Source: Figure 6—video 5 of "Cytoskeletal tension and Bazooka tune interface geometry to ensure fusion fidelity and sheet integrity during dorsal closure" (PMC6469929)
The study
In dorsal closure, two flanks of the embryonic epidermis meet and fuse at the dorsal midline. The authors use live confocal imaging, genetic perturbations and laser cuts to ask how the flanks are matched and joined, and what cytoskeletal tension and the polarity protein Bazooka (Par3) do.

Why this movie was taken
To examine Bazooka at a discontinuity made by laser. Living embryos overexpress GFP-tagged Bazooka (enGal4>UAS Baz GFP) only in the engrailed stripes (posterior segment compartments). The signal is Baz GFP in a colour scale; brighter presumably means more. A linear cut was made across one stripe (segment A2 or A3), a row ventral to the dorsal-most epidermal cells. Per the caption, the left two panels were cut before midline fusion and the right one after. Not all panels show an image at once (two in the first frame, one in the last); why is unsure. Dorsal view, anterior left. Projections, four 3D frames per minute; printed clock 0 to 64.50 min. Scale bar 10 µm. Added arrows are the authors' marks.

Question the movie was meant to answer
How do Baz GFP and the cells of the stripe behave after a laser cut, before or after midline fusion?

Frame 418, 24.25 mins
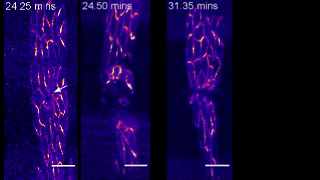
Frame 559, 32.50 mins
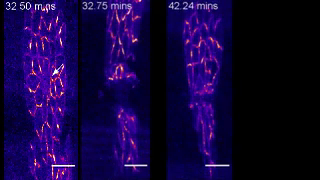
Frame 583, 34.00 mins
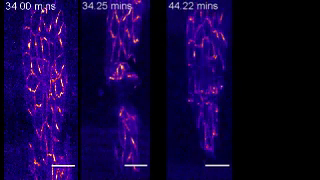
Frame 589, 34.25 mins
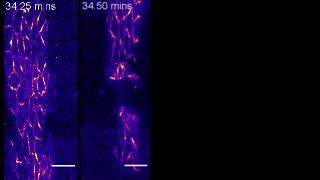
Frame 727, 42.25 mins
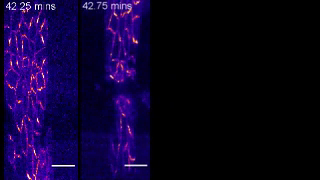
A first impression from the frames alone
The hole seals into a lasting rosette-like group of rounded, fully Baz-outlined cells that does not re-elongate. Seen: after the hole fills (about 22 min), one cell anterior to it and a pair posterior to it become rounded or polygonal with nearly complete Baz GFP outlines. They stay so from about 32 to 50 min, while much of the stripe keeps dorsoventrally elongated contacts. The meeting point stays faint. Inference: lateral neighbours may have closed the hole by converging, leaving a local patch with altered tension and less polarised Baz. The clear outlines partly follow a focus change near 32 min.

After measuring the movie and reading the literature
One flanking cell rounds up at wound seal
In one fly embryo, as a small laser hole in the skin closed, one of the three cells traced beside it changed from long and thin to about as wide as long and was still so, as far as the cropped picture shows, when that recording ended, while the other two stayed elongated.

The tests that would settle this finding cannot be run here: there is no membrane marker, 3D stack, myosin signal or recut. What follows rests on hand tracing of Baz GFP outlines in one embryo.

In that embryo the hole did not span the stripe, and Baz-expressing cells survived on both sides. The first reader saw a rosette of rounded, fully outlined cells left at the seal. One of three traced flanking cells fits. The anterior cell was long and narrow, with a DV/AP ratio of 3.9 before the hole opened and 5.1 while it gaped. As the hole filled it widened and shortened with no net area change, to 1.8 at frames 320-342 and 1.1 at 490-512. It was 1.2 at 589-615 and 1.5 at the end, where the panel edge cuts its border, so slight re-elongation is not excluded. Baz covered 0.59 of its outline before and 0.93 by frames 490-512, ahead of the brightness step at 553.

Several measurements go against the wider claim. The posterior pair is two elongated cells side by side, ending at 2.2 and 3.4. A nearby dorsal cell also has a nearly full outline, and its ratio also falls, from 3.0 to 2.2. Uncut stripes contain fully outlined polygonal cells. Patch-level Baz orientation at the wound was already low before the cut, rebounded at frames 592-660, and fell late together with dorsal tissue. Local polarity loss is therefore not shown. Contacts do seem to converge on the seal, but a rosette cannot be counted.

The likeliest account, at about 0.65, is that this cell was drawn sideways into the gap, and that widening a cell stretched the other way makes it round. Razzell and colleagues measured such widening, with rosettes, beside embryo wounds. The main rival is release of dorsoventral tension: in the second embryo, cut right across, the dorsal flap also shortens. Contralateral and ventral cells of the first embryo stayed elongated, which speaks against relaxation everywhere. Neither mechanism is tested.

The source paper marks this seal, describes intercalation and interlocking, and says muscle contraction prevented closer analysis. Its only still figure of the cuts shows the other two embryos. What is left as new is small: one cell, in one embryo, that had not clearly regained its elongation when the panel ended.

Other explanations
1. D/V tension release or general post-fusion relaxation. SEEN for: dorsal flap in the middle embryo shortens; dorsal cell 3.0->2.2; unwounded fused cells roughly 2:1 by eye with full outlines. Against: contralateral, ventral and posterior flanking cells stay at 2.2-4.4 while this cell reaches about 1. Untested: recoil. 0.18.

2. Lasting local reset of Baz polarity (first reader's idea). For: edge ratio of one cell 2.1->1.1. Against: no patch-specific fall; the ratio would also change with shape alone and with a new Baz-expressing neighbour across the seal. 0.07.

3. Focus or gain step near 32 min. For: real step at 553, which makes the posterior pair clearer. Against: the anterior cell is already at 1.1 with 0.93 coverage by 490-512. 0.04 for that cell.

4. Identity or tracing error. For: border dim before the cut; unblinded tracing. Against: its bright ventral vertex can be followed through the windows. 0.05.

5. Mitotic rounding. Against: area does not rise overall and no division is seen. 0.01.

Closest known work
Nearest: PMC3994776 (Razzell 2014, opened by keyword). Embryo epidermal laser wounds: cells anterior and posterior to the wound widen twofold, junctions shrink, rosettes form; UAS Baz GFP is lost at vertices before actin pulses. Same: direction of widening, rosettes, reporter. Differs: ventral epidermis, generally larger wounds; I found no follow-up of a cell's shape after sealing in the passages read. Left as new: only that one cell still has a low ratio after sealing.

PMC12731943 (opened by keyword): cells near healed embryo wounds keep large shape changes; soft plastic cells form rosettes in simulation. Differs: those cells are elongated; no Baz.

PMC6469929 (source, opened by keyword): intercalation and interlocking after the cut; shape not described.

PMC9148979 (opened by keyword): tissue cuts show rising tension in lateral epidermis during closure; no healing outcome.

PMC11500814 (abstract only): stable rosettes from tension remodelling in a model.

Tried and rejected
- Rounded posterior pair: rejected, 0 of 2.
- Full Baz outline as a wound mark: rejected.
- Patch-level loss of Baz orientation as specific: rejected.
- Focus step as cause of the anterior cell's rounding: rejected by timing.
- 'Persists at least 25 min' from my first draft: weakened, because the final outline touches the panel edge and reads 1.5.
- Early contralateral ratio: could not be traced.
- Individual cells in the middle embryo: not resolved well enough to trace.
- First crops of the middle and right panels had wrong coordinates, redone in a check.
- Figure 2-video 4: no wound, no test.

